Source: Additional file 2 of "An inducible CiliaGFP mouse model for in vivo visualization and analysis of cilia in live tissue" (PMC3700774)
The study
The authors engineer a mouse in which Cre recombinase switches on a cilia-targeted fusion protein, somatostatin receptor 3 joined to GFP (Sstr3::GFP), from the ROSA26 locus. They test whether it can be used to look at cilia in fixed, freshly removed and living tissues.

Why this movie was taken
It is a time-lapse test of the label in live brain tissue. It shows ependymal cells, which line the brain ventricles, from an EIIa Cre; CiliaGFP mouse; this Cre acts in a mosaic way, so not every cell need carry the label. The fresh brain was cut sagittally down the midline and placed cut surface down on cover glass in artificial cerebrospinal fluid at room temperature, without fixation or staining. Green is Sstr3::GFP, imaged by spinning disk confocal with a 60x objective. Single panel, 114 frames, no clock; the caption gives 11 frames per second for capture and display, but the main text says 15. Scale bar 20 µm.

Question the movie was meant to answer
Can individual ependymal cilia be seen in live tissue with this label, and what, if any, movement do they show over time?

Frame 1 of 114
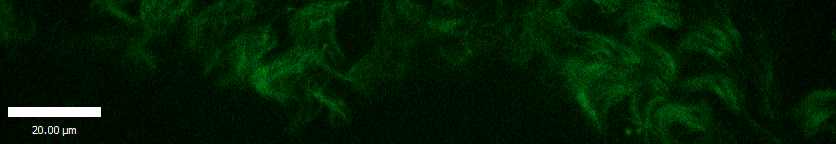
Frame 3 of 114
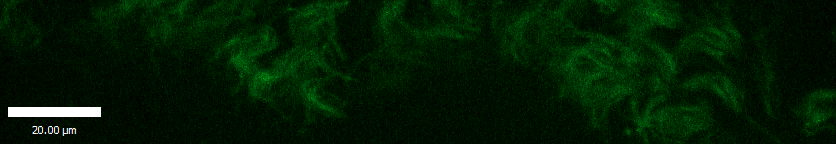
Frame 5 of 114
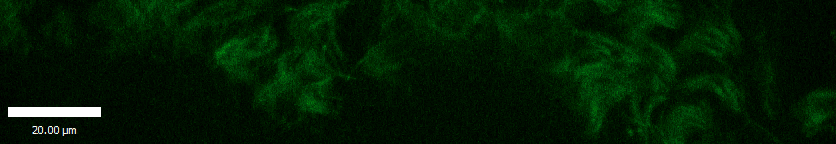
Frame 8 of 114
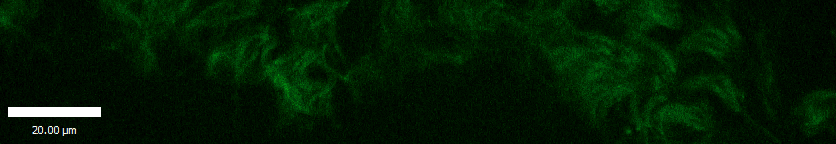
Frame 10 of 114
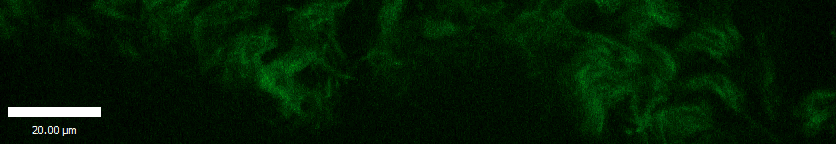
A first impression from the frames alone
Beat looks slow yet very regular, and the bundles are sharp enough to question aliasing. The kymograph through the V tuft shows about 12 evenly spaced bands in 114 frames, so it repeats about every ten frames (apparent 1.1-1.5 Hz). Mouse ependymal cilia are usually reported near or above 10 Hz. Two explanations make different predictions. (a) The beat is truly slow, perhaps from glass drag, cooling, ATP shortage or a membrane loaded with Sstr3::GFP. (b) A fast beat is folded down by sampling; at 11 frames per second, apparent 1.1 Hz could be 9.9 or 12.1 Hz. Under (b), an exposure lasting most of the frame interval should smear each cilium over much of a cycle, yet the V arms and hooks are often compact, with distinct edges. This favours (a) unless exposures were short. The exposure time is not given, so this stays inference.

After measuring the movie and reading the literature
Brain cilia tufts beat slowly, at different rates
In this single live mouse brain movie, ten of ten measured patches of cilia repeat a steady stroke every 3 to 19 frames; the strokes probably are not a camera illusion, but whether they are slow in real seconds depends on a frame rate and exposure that the paper does not settle.

Ependymal cilia line the brain ventricles and move cerebrospinal fluid. The first reader saw one tuft repeat every ten frames and asked whether this is a slow beat or a fast one folded down by a slow camera. The deciding tests (exposure time, raw timestamps, high-speed imaging, unlabelled tissue) cannot be run on these files.

The observation holds. The V tuft cycles at 0.1005 per frame, CV 2.6%, with real harmonics. It is not the rate of the whole field: ten of ten selected regions are periodic, at about nine resolvable rates from 0.053 to 0.324 cycles per frame. At the printed rates that is 0.6-3.6 Hz (11 fps) or 0.8-4.9 Hz (15 fps). The caption's 'synchronized' movement therefore does not extend across the field.

The sharpness argument is partly right. Pixel pulses are short, 0.18-0.26 cycle, in the crispest pixels of six of nine regions; three are broader, 0.33-0.41. A fast beat with exposure filling the frame would keep at most a third of the swing, so that version is effectively excluded. A fast beat with exposures of roughly 16-33 ms or less is not; the reader's 'few milliseconds' was stricter than necessary.

Direction adds a second test. A beat just below the frame rate should appear to run from tip to base. In ten of ten regions the delay grows outward into the lumen, though agreement with my base-to-tip proxy is weak in three. This speaks against 9.9 Hz but leaves 12.1 Hz. Published room-temperature mouse rates span 5.75-18.5 Hz, so folding at 11 fps should give some backward tufts; none was seen, but patches of one tissue are not independent.

So the motion was probably sampled faithfully (75%). Slowness in seconds is less certain (60%). The paper prints 15 fps in the text and 11 in the caption, and I found no exposure time or ependymal beat rate (Figure 2). Capture near 70 fps would put the mean at the published rate. As a method check, kidney movie S5 returned about 3.9-4.4 Hz at its stated 11 fps, near the paper's 4.58 Hz; it did not tell whether the lab used long exposures. No second ependymal movie exists.

Nearest known: mouse lateral ventricle slices at room temperature, 11.4 Hz. Room temperature alone thus does not explain a slow beat. Another group excluded slices outside 5-20 Hz, and undersampling is a published hazard. Any cause, including the label, is untested. The value is cautionary: do not take beat rates from this movie before reading its raw timestamps and exposure.

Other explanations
A. Fast beat folded from just above the frame rate (11.6-14.6 Hz at 11 fps): about 18%. For: matches published rates, shrinks the spread between tufts, passes the direction test. Against: needs exposures of roughly 16-21 ms or less in the sharpest regions (25-33 ms by medians) in a 91 ms frame, and all ten regions on one side of the frame rate. Not excluded.
B. Wrong timebase, truly captured much faster than 11/15 fps: about 15%. For: text and caption disagree; the frame is only 144 rows high; about 70 fps would bring the mean of the ten rates (0.165) to about 11 Hz; explains sharpness and direction. Against: both printed values are low. Pixels cannot decide.
C. Fold from just below the frame rate (9.9 Hz): about 4%; 0 of 10 regions run backward.
D. Fast beat with exposure filling the frame: <2%; modulation too deep.
E. Compression, splices, drift or noise: <1%; no duplicate frames, spatially coherent rates.
F. Sstr3::GFP load, glass contact, poor oxygen or tissue decline as cause of a slow beat: sub-cases of the best reading, all untested. Room temperature alone does not fit, since the published 11.4 Hz was at room temperature.

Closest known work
Nearest: PMC2791093 (opened): mouse lateral ventricle slices, room temperature, similar aCSF, 200 fps, baseline 11.4 Hz. Same tissue; apparent rates here are about 2-20 times lower; their aCSF was bubbled and perfused.
PMC4714969 (opened): cultured mouse ependyma, room temperature, 200 fps, 5.75-18.5 Hz; an SSTR3 fusion was expressed in motile cilia, but the passages read give no beat rate for those cells.
PMC3839296 (opened): mouse third ventricle; samples outside 5-20 Hz excluded as not natural for healthy slices.
PMC3555703 (opened): rat ependyma 27.7 Hz at 30 C; says a 25 frames/s relay misses faster beats; cites 10.7 Hz for mouse at ambient temperature.
PMC5651853 (opened): three ependymal rate classes, so rate heterogeneity is known.
PMC11312401 (search abstract only): isolated mouse tracheal cilia 3 to 15 Hz from pH 7 to 8.
Left as new: only the per-patch apparent rates of this movie and the pixel limits on aliasing.

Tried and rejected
Harmonic ratios as a blur test: not decisive, since full-frame exposure of a folded beat scales low harmonics almost equally; modulation depth used instead. Period jitter: weak only; the 0.113 region is noisy (explained variance 0.67, residual 0.057 cycle) and PMC3973360 gave no usable figure. Kidney S5 as proof of long exposures: some frames look like two superposed positions, but median folded width varied from 0.20 to 0.47 cycle between segments and the first component was drift; in the first segment widths were shorter than a full-frame exposure would allow, so S5 does not show that this lab used long exposures. Noise as an exposure proxy: display scaling and compression differ. Some narrow-width fits in a check are double-humped, so its 5th percentile is biased low.

